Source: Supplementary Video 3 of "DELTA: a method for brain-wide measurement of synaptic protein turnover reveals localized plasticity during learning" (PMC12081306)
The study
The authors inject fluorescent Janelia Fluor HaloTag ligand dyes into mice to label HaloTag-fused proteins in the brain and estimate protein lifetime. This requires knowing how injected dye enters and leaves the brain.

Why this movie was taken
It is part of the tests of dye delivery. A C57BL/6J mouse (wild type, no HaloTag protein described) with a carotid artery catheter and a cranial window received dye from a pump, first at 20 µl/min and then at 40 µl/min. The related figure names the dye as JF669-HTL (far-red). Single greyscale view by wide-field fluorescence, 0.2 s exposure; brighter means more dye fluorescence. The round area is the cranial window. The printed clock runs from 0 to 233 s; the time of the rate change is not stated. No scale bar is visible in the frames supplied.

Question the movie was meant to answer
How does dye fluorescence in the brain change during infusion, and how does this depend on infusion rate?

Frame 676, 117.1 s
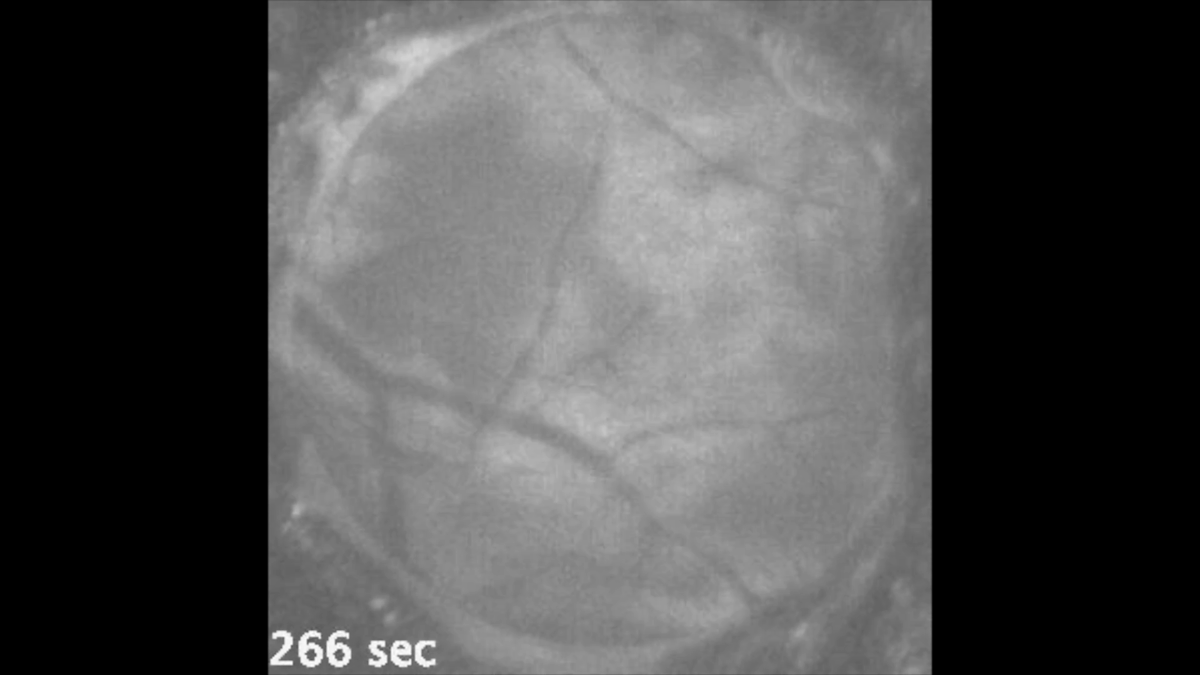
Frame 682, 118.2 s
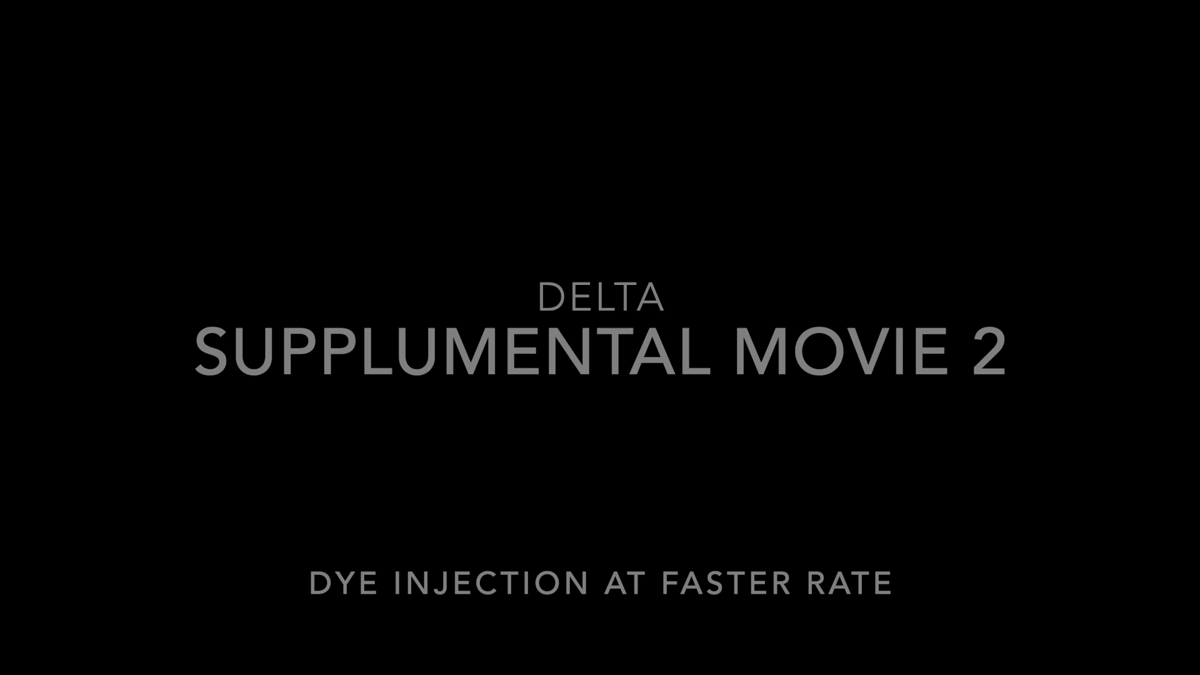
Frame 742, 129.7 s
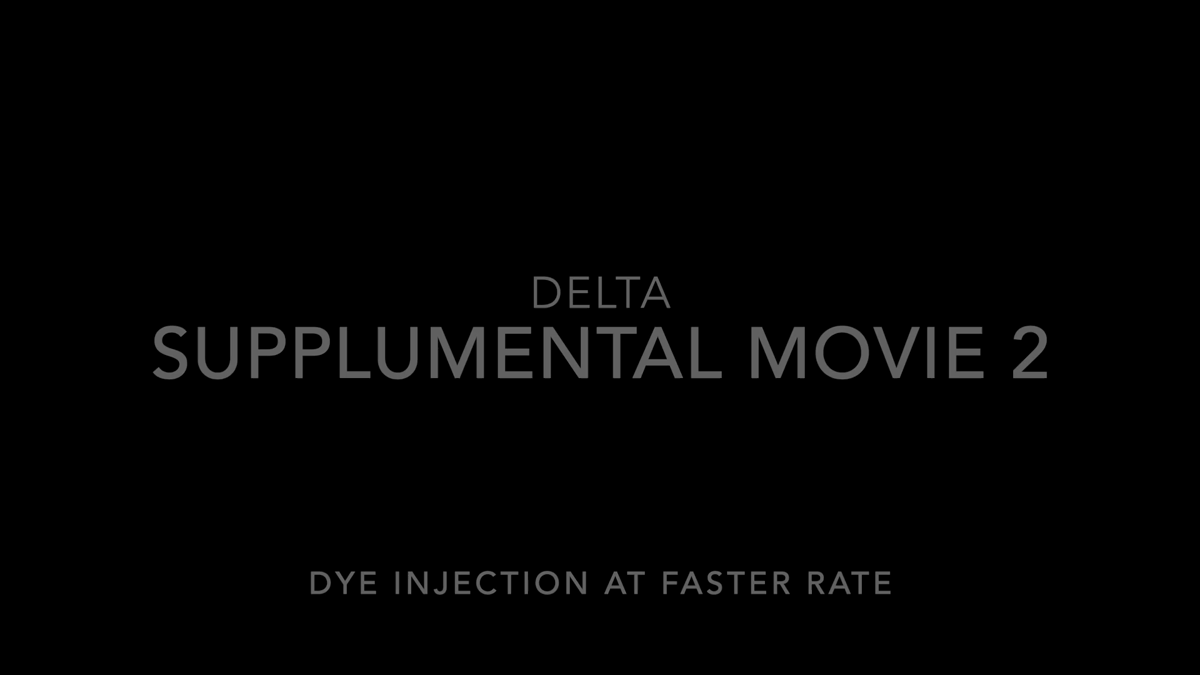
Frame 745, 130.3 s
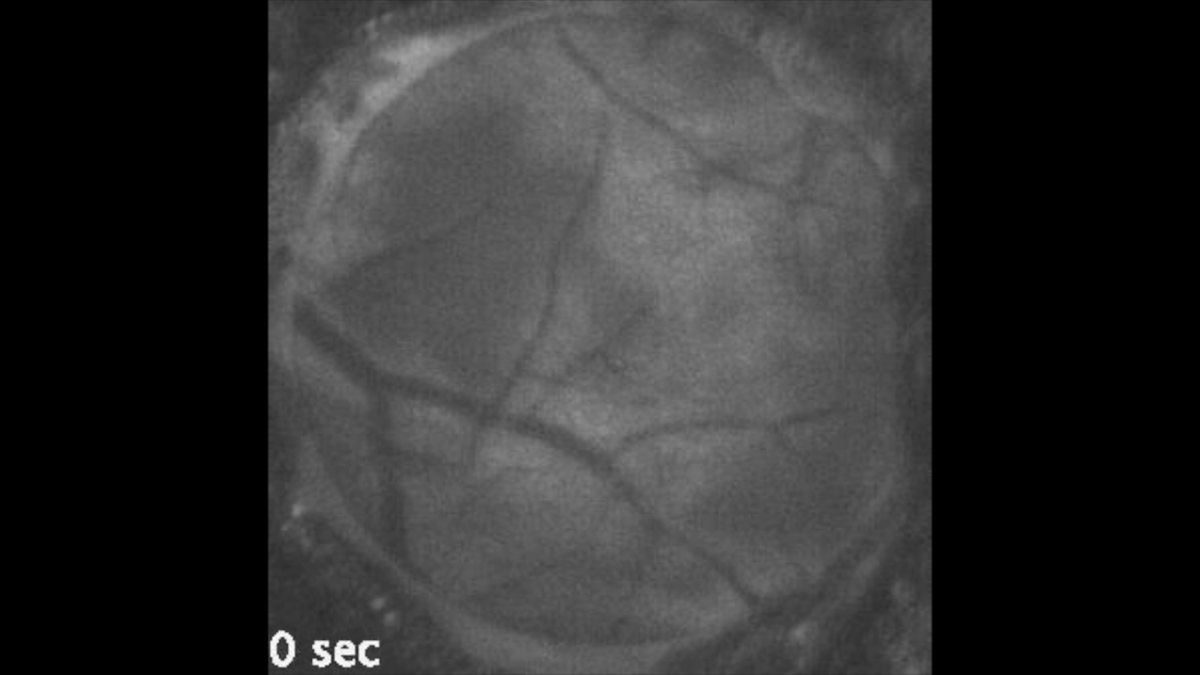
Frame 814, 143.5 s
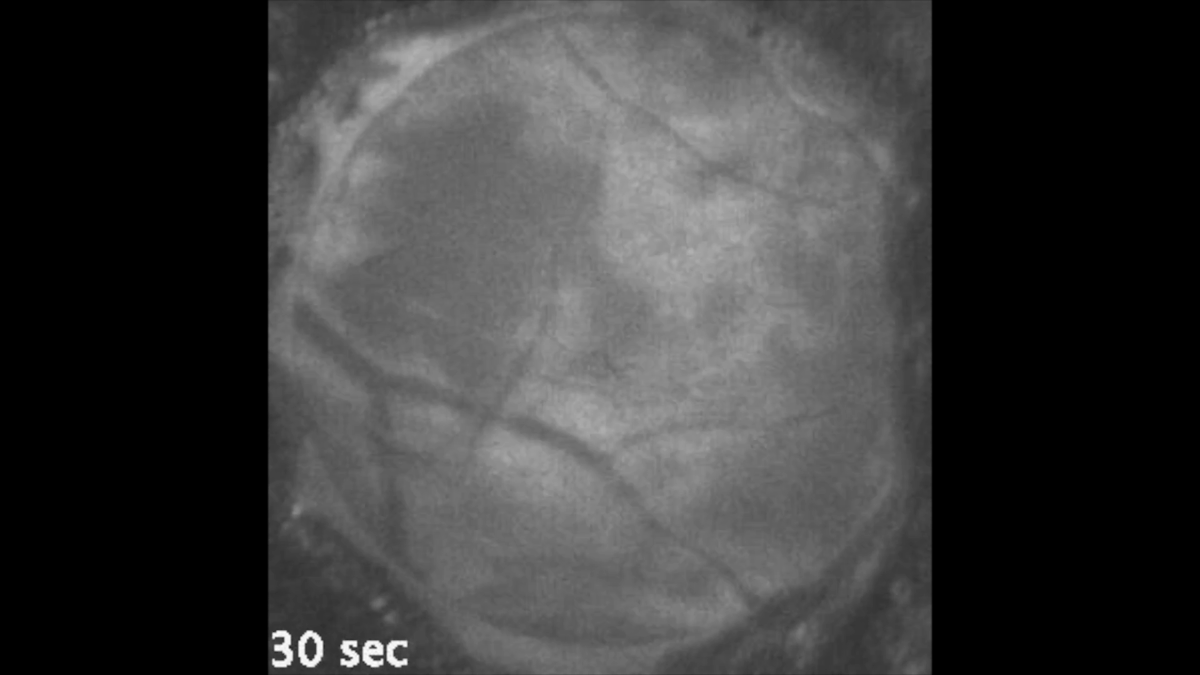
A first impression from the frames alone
Arterial signal disappears between recordings while the tissue pattern persists without a described HaloTag target. Seen: when the clock resets, the regional pattern from the slow infusion is still present although small vessels have lost their excess signal, and the vessels refill within seconds. Known: this is a wild-type mouse, so no HaloTag protein is described that could capture dye covalently. Inference: endothelium or parenchyma probably holds a slowly clearing pool by nonspecific binding, partitioning or slow efflux. For a pulse-chase method, such a pool could keep supplying ligand after arterial dye falls, blurring the end of the pulse. The gap duration is unknown.

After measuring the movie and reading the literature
Dye stays in brain tissue between infusions
Between a slow and a fast dye infusion in one mouse, the patchy dye pattern in the brain stays while a few thin vessel-like lines partly fade, and the authors had already plotted this leftover dye, measured how it clears, and put it in their model.

The first reader saw that when the clock resets between two infusions, the patchy cortical pattern remains while small vessels lose signal, and inferred a slowly clearing dye pool that could blur a pulse-chase experiment.

What cannot be tested comes first. The pause length, pump state and vessel identity are not given, and wide-field imaging cannot say whether dye sits in endothelium, membranes or parenchyma. There is one break in one mouse.

The vessel half of the observation is weaker than stated. When lines were chosen without using the frames at the break, 2 of 6 and 2 of 8 lost contrast, the same two structures; none rose. Vessels that were dark before dye dropped in 9 of 13 or 4 of 13, depending on an unknown change in display gain. An earlier estimate of a loss of about half and a 5 s refill came from a mask chosen partly on the test frames. So a few thin lines dim; the arterial signal as a whole is not shown to disappear. All five window regions do rise faster in the first 6.6 s than later, as expected if blood refills with dye.

The tissue half is firm. The pattern is absent before dye, grows during infusion, and correlates at 0.995 across the break without movement. Over 116 patches, 0.92-1.00 of the accumulated contrast is kept for plausible display gains; 52 of 58 bright patches stay in the brighter half. The gain of 0.92 was fitted on the same pattern, so the exact fraction is not independent.

The best explanation is ordinary: a small blood-borne pool plus a larger tissue pool that clears slowly, with no HaloTag protein needed. The mechanism of holding is inferred. The break alone gives no washout time; the paper's own points do. In this mouse fluorescence stays high to about 1,000 s after the stop and falls over hours, and a second mouse does likewise.

All the main content is in the source paper. It plots the dip and clearance (Extended Data Fig. 5), fits 14 and 197 min components (Extended Data Fig. 1), models a lipid pool (Extended Data Fig. 2), marks the clearance period in Fig. 1, and explains how slow clearance inflates lifetime. Left over is a spatial detail: the uneven loading persists through the pause. Uneven delivery after carotid injection is known in rat. Region-specific washout is untested.

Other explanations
1. Display rescaling creates the vessel drop. FOR: grey offset; the dark-vessel count falls from 9 to 4 of 13 when gain goes from 0.92 to 1. AGAINST: two bright lines drop at either gain and then regain contrast within one recording; shifted controls move little. Likelihood 0.1 for the vessel part; it cannot create the dip in the paper's own trace.
2. Pattern is anatomy, autofluorescence or lighting. AGAINST: it grows during infusion (hot-minus-cold 0.9 to 34.9) and is nearly unrelated to the pre-dye image, r = 0.35. Likelihood 0.01.
3. Pause too short for blood to clear, so persistence at the break is trivial. FOR: pause unknown; most lines keep their contrast. AGAINST: two lines dim, and post-stop points in 2 of 2 mice show retention for many minutes. Likelihood 0.2 that the break alone carries no washout information; 0.03 that dye is not retained at all.
4. Pump never stopped. AGAINST: dip, flat stretch and fast rise; no pump log. Likelihood 0.05.
5. Remaining line contrast is vessel-wall or recirculating dye. Compatible with the main reading; untested.

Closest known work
Nearest: PMC12081306, the source paper (opened). Same mouse, dye and pause; it plots the dip, retention and clearance, models a slow lipid pool and simulates the effect on lifetimes. Left over: only that the spatial pattern persists across the pause while two thin lines dim.
PMC4015060 (opened): carotid FDG in rat; uptake follows the infused territory and it cites streaming as a cause of uneven delivery. Same: uneven carotid delivery. Differs: PET, FDG, no pause.
PMC12636304 HaloTrace (opened): says free HaloTag ligand is mostly gone in about 1 h and not retained in vessels. Differs: cell-impermeant ligands, barrier leak.
PMC12595484 (not opened; opening text only): rhodamine-ligand equilibrium versus distribution coefficient; a lead.

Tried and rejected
First vessel run crashed. Its repeat used one mask chosen partly on start-B frames; the claim 'vessels lose about half' rested on it and is withdrawn as a general statement after independent masks gave 2 of 6 and 2 of 8. A mask from recording A gave 1 clear drop of 7 pieces (a second piece, 6.2 to 3.9-4.7, is marginal); most of it is tissue beside veins, and its exponential fit did not converge. Absolute intensity across the break was rejected (gain 0.65 to 0.95). Reading retention at gain 0.92 alone was rejected as circular. Pause length could not be read from the plot. Searches found nothing closer.

